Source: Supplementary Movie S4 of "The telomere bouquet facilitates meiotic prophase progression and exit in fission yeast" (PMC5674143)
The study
The authors film single fission yeast (Schizosaccharomyces pombe) zygotes going through meiosis and test what the telomere bouquet does. The bouquet is the clustering of telomeres at the nuclear membrane near the spindle pole body (SPB, the yeast microtubule organising centre); it needs the protein Bqt1.

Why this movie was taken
It is an auxin-treated example from the experiment in which Bqt1 is degraded on demand. The cell lacks rdh54 (a meiotic recombination gene) and carries Bqt1 fused to an auxin-inducible degron plus SCF-TIR1; auxin was normally added about 30 min before filming. Red: chromosomes (Hht1-mCherry, histone H3). Green: microtubules (GFP-Atb2, tubulin). Blue: SPB (Sid4-Cerulean). The degron tag on Bqt1 is not one of the listed colours. Single merged panel; each image comes from a continuous z sweep of 3.6 µm, deconvolved. One frame every 5 min, 57 frames, about 280 min; the clock is printed as h:min:s. Scale bar 5 µm.

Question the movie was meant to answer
When Bqt1 is removed by auxin, how do the chromosomes, microtubules and SPB behave through the rest of meiosis?

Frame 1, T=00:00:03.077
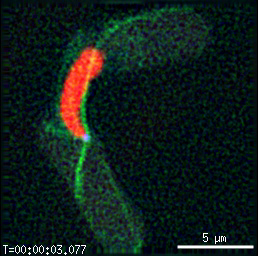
This zygote is in meiotic prophase, at the horsetail stage: the SPB leads one end of a stretched nucleus, and the histone-marked chromatin, about 6 µm long and bent along the cell, tapers to meet it. Tubulin marks microtubules running from the SPB in both directions, one about 4 µm ahead into the empty half of the zygote and one back alongside and over the nucleus. In other work, dynein anchored at the cortex pulls on such microtubules and sweeps the nucleus back and forth, helping homologues align and recombine. Bqt1, with Bqt2, links telomeres to the envelope protein Sad1 beneath the SPB, so the pull reaches the chromosomes through their ends. The bouquet also prepares the SPB for building a spindle later.

Auxin should direct SCF-TIR1 to destroy Bqt1, testing whether the bouquet is still needed once prophase is under way; loss of Rdh54 impairs recombination, and may prolong this stage.

For now the chromatin still reaches the SPB and there is no spindle. That fits a bouquet still holding, or released only recently, but neither telomeres nor Bqt1 are labelled, so histone alone cannot decide. A single frame also shows the posture of movement, not movement itself.

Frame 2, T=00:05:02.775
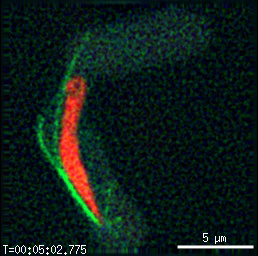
The horsetail nucleus is moving: over five minutes its leading tip has travelled about 5.5 µm into the half that lay ahead of it, while its rear followed by only about 2 µm, stretching the chromatin from roughly 6 to 10 µm. This confirms the movement that the first frame could only suggest. The long forward microtubule is gone and tubulin now trails from the tip along the nucleus, splitting into one strand toward the cortex and another toward the opposite arm. Probably cortical dynein reeled the SPB in as the leading microtubule shortened, and the rearward microtubules could power the return stroke.

Chromatin drawn to a fine point at the microtubule convergence shows that force still reaches the chromosomes, favouring a bouquet that is still at least partly intact. Sid4 is not distinct here, probably because the SPB moved between exposures or left focus, so its link to the tip is inferred. The histone-poor patch at the blunt rear may be the nucleolus. No spindle has formed, so prophase continues.

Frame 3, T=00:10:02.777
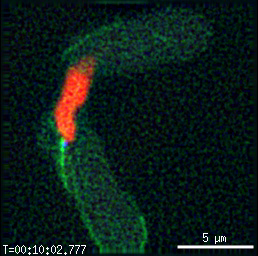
The horsetail nucleus has swung back and recoiled: its SPB-side tip has withdrawn about 5.5 µm toward the bend of the zygote while its rear moved only about 1.5 µm further, shortening the chromatin from roughly 10 to 6 µm. The rearward microtubules seen earlier probably drew the SPB back through cortical dynein, although pushing by a microtubule growing against the arm it left, or elastic recoil, could contribute. The array has since been rebuilt, with the main visible microtubule running about 3 µm from the SPB into the arm just vacated, perhaps ready for another stroke.

Sid4 is now distinct where the microtubule meets the chromatin, supporting the earlier inference that the SPB sits at the tip. The chromatin still abuts it but ends bluntly, not in a fine point. That may simply be lower tension; a loosening bouquet is also possible, and one frame cannot separate them. With no spindle, the cell remains in prophase.

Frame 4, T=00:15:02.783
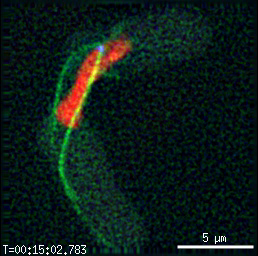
The SPB has carried on through the bend into the other arm, moving about 6.5 µm in five minutes. The chromatin end it had occupied moved only about 1 µm, so the SPB has passed most of the chromosome mass. This corrects my earlier guess that the microtubule at 10 min was poised for a stroke into the vacated arm; it was more likely trailing.

Two long microtubules now trail from the SPB, one about 11 µm long over the nucleus and deep into that arm, the other along the outer cortex. Dynein probably pulled on a leading microtubule that has since shortened, though trailing growth may have pushed.

Chromatin now lies on both sides of Sid4: the main body narrows toward it, while a fainter lobe, probably the former rear, extends beyond. A tethered nucleus turning around could fold this way, but so could an SPB sliding past released telomeres. Still no spindle: prophase continues.

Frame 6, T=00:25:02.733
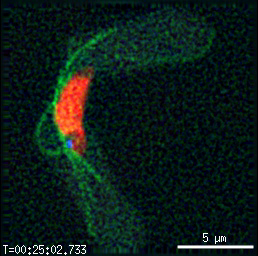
The SPB is now being pulled largely independently of the chromosomes, as expected if Bqt1 loss has released telomeres. At 20 min it had run about 6 µm further along its arm, leaving the visible chromatin nearly 4 µm behind with only tubulin in the gap. By 25 min it had reversed by about 11.5 µm, past the chromosome mass to its opposite end. The chromatin stayed near the bend, and its dense body shifted only 1-2 µm.

This favours the sliding interpretation of the fold at 15 min. Some drag persists: at 20 min the chromatin tapered toward the SPB, through the nuclear envelope or a few residual attachments, perhaps in strands too faint for histone to show.

Microtubules now extend from the SPB into both arms, and one bows out at the bend, probably under compression. Motility therefore survives while its coupling to chromosomes weakens. The histone-poor lobe beside Sid4 may be the nucleolus. Without a spindle, the cell remains in prophase.

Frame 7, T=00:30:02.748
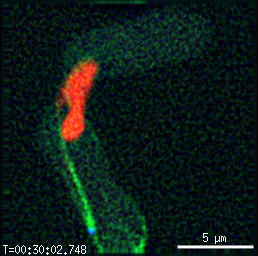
The SPB has uncoupled still further from the chromosomes: in five minutes it has run about 6 µm deeper into its arm, while the main chromatin mass stays near the bend. About 6 µm now separates Sid4 from the nearest histone signal, more than at 20 min, and the chromatin faces it with a rounded end. The lost taper suggests that little pull now reaches the chromosome ends, strengthening the case for released telomeres, though thin strands or a narrow tube of nuclear envelope could still span the gap unseen.

One bright microtubule bundle trails from the SPB to the chromatin, and a short stretch of tubulin lies ahead toward the cortex. Cortical dynein probably still pulls on the leading side, with pushing by the trailing bundle possible. The microtubules in the opposite arm have largely gone.

The chromatin has narrowed at its middle beside a histone-poor lobe, perhaps the displaced nucleolus. This is probably deformation rather than division: the bundle lies outside the chromatin with one visible SPB, so I see no spindle.

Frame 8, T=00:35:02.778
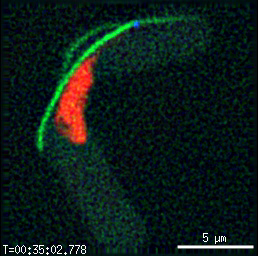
The SPB has reversed and crossed into the opposite arm, about 14 µm away in a straight line, passing the chromosomes without carrying them along. The main chromatin mass stayed within about 1 µm of its position near the bend, strengthening the case that most telomeres are released while the motile machinery still works.

The release looks incomplete, though. Chromatin now tapers toward the SPB, and a faint histone thread runs beside the microtubules to within about 1 µm of Sid4, with the dense mass some 3.5 µm behind. This tempers my reading at 30 min that little pull reaches the chromosomes: a few chromosome regions, or envelope drawn out with some chromatin, probably still follow.

One microtubule runs about 4 µm ahead along the cortex, where dynein could pull, while an 11 µm bundle trails, curving past the chromatin. The mid-chromatin narrowing has largely gone, supporting deformation rather than division. The probable nucleolus now lies at the trailing end. Still no spindle: prophase continues.

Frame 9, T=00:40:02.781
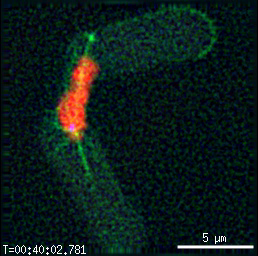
The SPB has returned about 8 µm to the chromosomes and now lies over the far end of the chromatin, while its strong microtubule array has largely disassembled. The chromosomes again barely shifted: the mass is still about 5.5 µm long near the bend, and the tapered end and histone thread have gone. The residual pull seen at 35 min has therefore relaxed. Sid4 overlapping histone need not mean reattachment, since the SPB could simply be passing in projection.

The 11 µm bundle has given way to thin, short tubulin: one microtubule reaching about 2.5 µm into the arm beyond the SPB, another emerging from the opposite chromatin end and finishing in a bright dot, and faint fibres around the SPB end. This may be a pause between strokes, or the start of the change from horsetail microtubules to the radial array that, in other work, precedes meiosis I and gathers scattered chromosomes. The dot could be a bundled or end-on microtubule; it carries no visible Sid4, and I see no spindle.

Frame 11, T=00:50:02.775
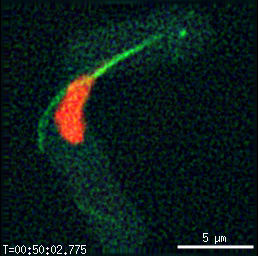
The SPB is still making horsetail strokes, and a few chromosome regions probably still follow it while most stay behind. At 45 min a histone thread nearly 4 µm long stretched into one arm, beside only weak tubulin. By 50 min it had withdrawn, and chromatin instead tapers toward a bundle about 5.5 µm long in the opposite arm. The main mass moved less than 1 µm, so the pull has switched direction without carrying it along. Residual telomere links could draw such a thread, as could stretched envelope carrying some chromatin.

A second microtubule curves about 5 µm around the outer cortex at the bend. This rebuilt array makes the 40 min disassembly look like a pause between strokes rather than the onset of the radial array. Sid4 is not distinct, so the SPB's position is inferred; the tubulin dot ahead of the bundle could lie near it or be a separate microtubule end. The bundle lies outside the chromatin, so I read it as cytoplasmic, with prophase continuing.

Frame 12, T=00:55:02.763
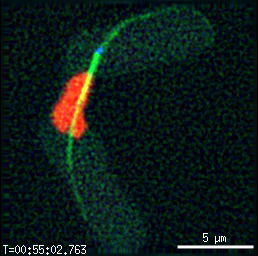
The SPB still organises a horsetail array, and it now lies between the chromosomes and the end of the arm, with microtubules extending both ways. Sid4 is distinct again, about 1.5 µm beyond the chromatin. If the SPB was near the tubulin dot at 50 min, it has since backtracked 5-6 µm, though that start is inferred.

One microtubule runs ahead for at least 4 µm and continues faintly along the cortex toward the arm's tip, well placed for dynein to pull. A bundle of about 11 µm trails over the nucleus into the other arm. It thins away from the SPB, probably because its microtubules end at different distances.

The chromosomes have again stayed near the bend, and their tapered end is now blunter, so the residual pull inferred at 50 min has probably slackened. A notch at their far end lines up with the bundle, which may press a groove into the nucleus. With one visible SPB and a bundle extending far past the chromatin, I see no spindle: prophase continues.

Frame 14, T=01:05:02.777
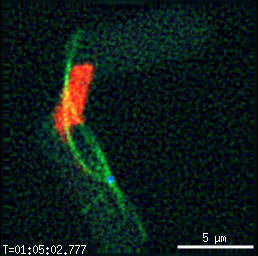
The SPB is still making long horsetail strokes without moving the main chromosome mass. By 60 min it had crossed about 13 µm into the opposite arm, trailing a bright, nearly straight bundle, and by 65 min it had come back about 4.5 µm. The microtubule I described as ahead at 55 min therefore did not mark the net direction of travel, although a brief stroke that way could have gone unseen.

The chromosomes stayed near the bend, nearly 8 µm behind the SPB at 60 min and about 4 µm at 65 min. Faint histone signal alongside the microtubules suggests that a few chromatin strands still follow, through residual telomere links or stretched envelope.

The trailing bundle has split into two strands, one straight and one bowed over the chromatin. The bowed one is probably compressed as the SPB returns, though the pair could instead skirt a histone-poor extension of the nucleus. With a single SPB and no spindle, prophase continues.

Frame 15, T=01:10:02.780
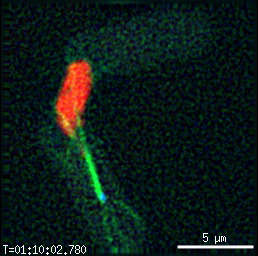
The SPB remains uncoupled from the chromosomes, but it has rebuilt its microtubule array. Sid4 sits only about 1.3 µm further into its arm, the smallest net shift for some time, although a full stroke out and back could fit between frames, so this need not mean that motility is slowing.

The split trailing array has become one bright, straight bundle about 5 µm long, strongest near the SPB and fading at the chromatin. The bowed strand, the leading microtubule and the long extension beyond the nucleus have largely gone, probably through shortening and bundling. The straightness fits release of the compression proposed at 65 min.

The main chromatin mass stays near the bend, with its nearest end about 4.5 µm from Sid4. A faint histone patch beside the bundle suggests that some chromatin, or envelope carrying it, still extends toward the SPB. The bundle has one visible SPB and lies mostly outside the chromatin, so I still read this as prophase rather than a spindle.

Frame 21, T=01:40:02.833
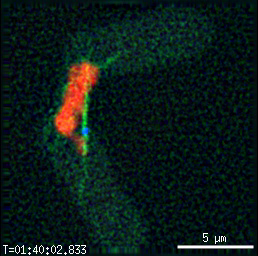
The horsetail drive is probably winding down. The SPB has stayed in one arm for the whole half hour: it shifted back and forth by 1-2 µm until 1:20, then drifted steadily about 5.5 µm toward the chromosomes. Full strokes between frames remain possible, but repeated small shifts now favour real slowing, which I left open at 70 min. The bright trailing bundle has also thinned, leaving weak microtubules in both arms and one running past the chromatin through Sid4. This could be prophase ending, or a longer pause like the one at 40 min.

Some chromatin still followed the SPB: a faint histone thread ran to Sid4 by 1:35, supporting a few residual telomere links or drawn-out envelope. By 1:40 the SPB had retreated past the thread's tip, leaving it hooked about 1.3 µm behind, so it was probably slack or lagging rather than held taut. The main mass stayed near the bend and became lobed, perhaps through early condensation or deformation. One visible SPB and no spindle mean meiosis I has not visibly begun.

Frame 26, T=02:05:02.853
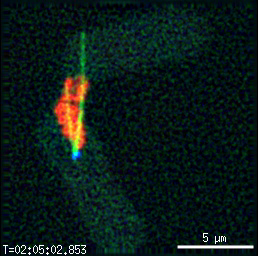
The horsetail stage has probably ended, and the cell is preparing for meiosis I. After one last displacement of about 1.6 µm away from the chromosomes by 1:45, the SPB stayed within about 1 µm, favouring prophase exit over the pause I left open at 1:40. From 1:55 the smooth chromatin broke into lumpy strands with gaps, so the chromosomes are probably condensing, as I only suspected before.

Microtubules have since regrown from this parked SPB. Two bright strands now diverge through or over the chromatin, one about 8 µm long and reaching 3 µm beyond it. This resembles the radial array that, in other work, collects scattered kinetochores at meiosis I onset (PMC9701203). Consistent with retrieval, the main mass has moved about 0.6 µm closer, and the trailing thread, still a speck beside Sid4 at 1:50, is no longer distinct. The strands could instead be an early monopolar spindle inside the nucleus; projection cannot settle this.

The SPB itself is changing. Its Sid4 signal has grown by more than half since about 1:35, and its round spot has lengthened from about 0.6 to 0.8 µm. SPBs duplicate early in prophase (PMC3382715), so the paired SPBs are probably starting to part, though Sid4 recruitment could contribute. No bipolar spindle is visible.

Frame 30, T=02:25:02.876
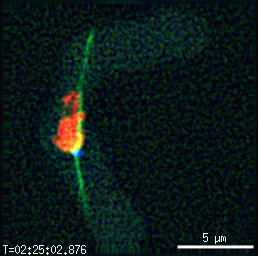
The chromosomes are being gathered toward the parked SPB before meiosis I, which supports the retrieval proposed at 2:05. Sid4 barely moved, while the main chromatin mass shortened from about 4.8 to 2.6 µm, mostly between 2:15 and 2:20, and now abuts it. Microtubules probably help haul chromosomes in, as in the radial array known from other work, but condensation and rounding of a nucleus no longer being dragged could also compact them.

One strand over the chromatin has gone. The other still reaches about 8 µm from the SPB, and a new microtubule has grown to nearly 4 µm into the opposite arm. Because both extend far past the chromatin, these two are probably cytoplasmic rather than a monopolar spindle. Brighter tubulin beside the SPB could still include an early spindle.

A dim histone loop stays behind at the far end, perhaps rDNA chromatin around the nucleolus, or a lagging arm. From 2:10 Sid4 forms a short bar about 0.8 µm long, with tubulin meeting one end and little at the other. The duplicated SPBs therefore probably lie side by side, already unequal in their microtubules, but no spindle runs between them.

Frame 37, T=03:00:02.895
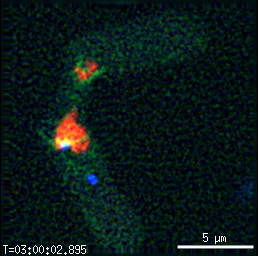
The two SPBs are coming apart without a spindle between them, so the meiosis I spindle is probably monopolar. The Sid4 bar seen at 2:25 was probably already this pair: its two bodies are about 1 µm apart at 2:40 and nearly 3 µm by 2:55, with similar Sid4 content at 2:45. One stays in a notch of the chromatin with a compact tubulin patch. The other lies in the cytoplasm, with only a short, faint microtubule beside it at 2:50-2:55. A cytoplasmic microtubule may have pulled it away. In other work, bouquet loss impairs insertion of SPBs into the nuclear envelope (PMC10679444, PMC8435293), which would explain a detached SPB.

The long cytoplasmic microtubules were lost gradually: the one crossing the chromatin was still bright at 2:40, several thinner strands ran toward the stray loop until 2:55, and by 3:00 nearly all had gone, as expected on M-phase entry.

Retrieval was incomplete. Between 2:35 and 2:40 the dim histone loop moved about 2 µm away along the microtubules, although a small bead behind it rejoined the main mass by 2:55. The loop now lies beside a short tubulin strand, perhaps nucleolar chromatin or an unretrieved chromosome.

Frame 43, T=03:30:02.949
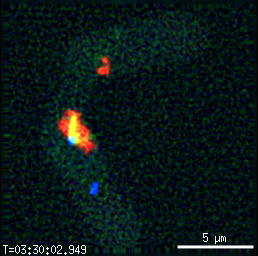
Meiosis I is under way on a defective spindle, which supports the monopolar reading. By 3:05 the tubulin patch had grown into short strands fanning from the chromatin-bound SPB, and by 3:10 into two thick diverging bundles. One then shrank, leaving by 3:30 a main bundle about 2 µm long plus a short side stub. Sid4 marks only their shared base, and the chromosomes have not split into two masses, so nothing shows working bipolar segregation. In the study's untreated cell, Sid4 marked both spindle ends within about 10 minutes.

The outer Sid4 body, now about 3.5 µm away, nucleates no visible microtubules, probably because it lacks access to nuclear tubulin or nucleators. It is not a minor scrap: from 3:05 it carries more Sid4 signal than the nuclear body, and from 3:10 it often looks two-lobed. It is probably a whole, perhaps duplicated, SPB that failed to insert.

The stray chromatin formed a ring filled with hazy tubulin until about 3:25, when a faint line of tubulin also ran toward it. The haze then faded as the ring collapsed into a clump. It may have enclosed a pocket of nucleus, perhaps nucleolus. No microtubule clearly holds it now, so retrieval looks unlikely.

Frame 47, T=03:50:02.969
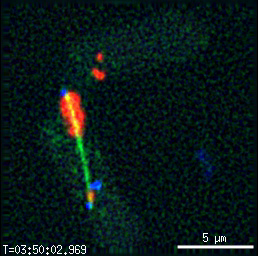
The nuclear SPB has now split in two and built a bipolar spindle. At 3:35 a second Sid4 focus appears about 1.5 µm from the first, with a bundle between them and a second short strand that is gone by 3:40. The nuclear Sid4 signal is divided, ending nearly equal at the two poles, while the outer body keeps its own. The new pole therefore came from the nuclear SPB, not from late insertion of the detached one.

The poles then separate to about 3.5, 5 and 7.7 µm without a visible pause, and the bundle thins, consistent with anaphase-like microtubule sliding and growth. This could be a meiosis I spindle that became bipolar late. Equally, meiosis I may have failed on the monopolar array, and the nuclear SPB's two halves may now be serving meiosis II; the two-lobed outer SPB fits similar duplication there.

Segregation is grossly unequal. The main chromatin stays with one pole and only a small histone bead accompanies the other, leaving about 3.5 µm of nearly bare spindle. Earlier attachment to the first pole could explain this; poor homologue linkage without Rdh54 could contribute. The outer Sid4 body still has no clear microtubules of its own, and the stray chromatin, now two clumps, remains unretrieved.

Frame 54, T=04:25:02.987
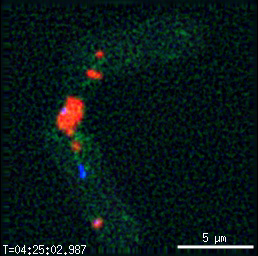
The division has ended with grossly unequal nuclei. The spindle finished elongating, its poles reaching about 10 µm apart by 3:55 as most of its tubulin was lost. It was a faint remnant at 4:00 and gone by 4:10. Both poles then sprang back, mostly by 4:00, and now lie about 7.7 µm apart, as expected if the spindle had been holding a strained envelope or cytoplasm apart.

The main chromatin, one pole still at its side, shortened and rounded, while the far pole kept only its small histone bead. Another bead was parting from the main mass at 3:55 but stopped about 1 µm away. It is probably a lagging chromosome stranded when the spindle broke down. The two stray clumps were never collected.

The third Sid4 body, often two-lobed, drifted back about 1.3 µm without visible microtubules, so it remains inactive.

Tubulin is now diffuse. Half an hour after breakdown began, no new spindle is visible. In the study's untreated cell, meiosis II spindles formed within about 5-10 minutes of the first one's loss, so this is longer than that interval. Either the cell has stalled before meiosis II, or the bipolar spindle was itself the last division.

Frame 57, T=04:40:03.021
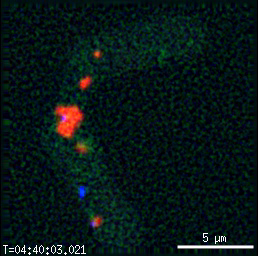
The cell shows no further division, and the film ends with its nuclei unequal. Tubulin stays diffuse about 45 min after the spindle began to break down, apart from a faint spot or short streak beside the lagging bead, which has no Sid4 at its ends. Each pole shows a single Sid4 focus, so no new pair of poles is resolved. If the spindle was meiosis I, this favours arrest or long delay before meiosis II; if it was meiosis II, no further spindle is expected. Imaging stress could also contribute.

The third Sid4 body drifted about 1.3 µm toward the far pole, mostly by 4:30, again without visible microtubules. It probably moves passively in the cytoplasm.

The larger stray clump shifted about 0.8 µm toward the main chromatin, but its smaller partner and the lagging bead stayed apart, so this is probably drift or nuclear relaxation rather than retrieval. The main mass compacted around its notched SPB.

After auxin, then, the SPB kept moving while chromosomes fell behind, and late, faulty spindle assembly left them grossly missegregated. In the study's untreated cell the chromatin kept to the SPB and a bipolar spindle formed promptly. That points to Bqt1 loss, provided that cell also lacks Rdh54.

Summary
In meiotic prophase, microtubules and, in other work, cortical dynein swing the SPB through the zygote. Bouquet-held telomeres let chromosomes follow. At 0:00-0:05 the chromatin tapered to the SPB and stretched from about 6 to 10 µm. From 0:15-0:25 the SPB slid past the chromosomes, then kept making long strokes while the main mass stayed near the bend. Faint histone threads suggest some residual coupling. Motility declined after about 1:10. By 2:05 the SPB had parked, its Sid4 signal growing and lengthening, and chromosomes were condensing. By 2:25 most chromatin was compacted against the SPB, with a loop left outside.

From 2:40 Sid4 resolved into two bodies, one drifting into the cytoplasm. Cytoplasmic microtubules were lost by 3:00. The chromatin-bound body carried a monopolar-looking fan of microtubules from 3:05, and at 3:35 it split into two poles of a bipolar spindle. The spindle reached about 10 µm at 3:55 and was gone by 4:10. Most chromatin stayed at one pole, a bead went to the other, and several pieces were stranded. No further spindle was visible by 4:40.

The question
Largely answered for this cell. After auxin, chromosomes fall behind (0:20-0:35, 1:00-1:10) while the SPB and its microtubules stay motile, so coupling is lost rather than the motor. The SPBs come apart with one left outside (2:40-3:00), the spindle is first monopolar (3:05-3:30), then bipolar from the nuclear SPB alone (3:35), and segregation is grossly unequal (3:50-4:40). In the untreated cell of Movie S3, chromatin stayed within about 0.6 µm of the SPB when Sid4 was visible, a bipolar spindle formed within about 10 minutes, and two large masses segregated with a few trailing pieces. Trailing pieces alone are therefore not specific to auxin. This comparison points to Bqt1 loss if that cell also lacks Rdh54, which the movies do not show. Bqt1 and telomeres are unlabelled here, five-minute intervals miss individual strokes, and this is one cell.

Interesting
1. The outer Sid4 body shows no clear microtubules of its own from 3:05 onward, yet carries more Sid4 signal than the nuclear body and often looks two-lobed. It is probably a whole, perhaps duplicated, SPB that never inserted into the envelope, rather than a fragment. I am confident it is largely inactive and less sure of its structure. Imaging Cut12, Sad1 and the γ-tubulin complex component Alp4, with correlative electron microscopy, would test this.

2. The second working pole appeared about 30 min after the first bundles, by division of the nuclear Sid4 signal while the outer body kept its own. Either meiosis I became bipolar late, or meiosis I failed on one pole and this spindle was meiosis II. The missing later spindle fits the second reading, since untreated meiosis II spindles follow within 5-10 min; the 10 µm length, like that of a meiosis I spindle, fits the first. Meiotic stage markers such as cyclin Cdc13 or Rec8, with kinetochore markers and faster imaging, would decide.

3. Histone threads still followed the SPB at 0:35, 0:45 and 1:35. They could be surviving telomere links, another tether, or drawn-out envelope. In the study's movie of Bqt1 loss in auxin (S2), a row of dots, probably telomeres, trails behind the SPB before parting from it, which supports residual links. My confidence is moderate. Taz1 and nuclear envelope markers, plus a tagged Bqt1 to measure depletion, would show which.

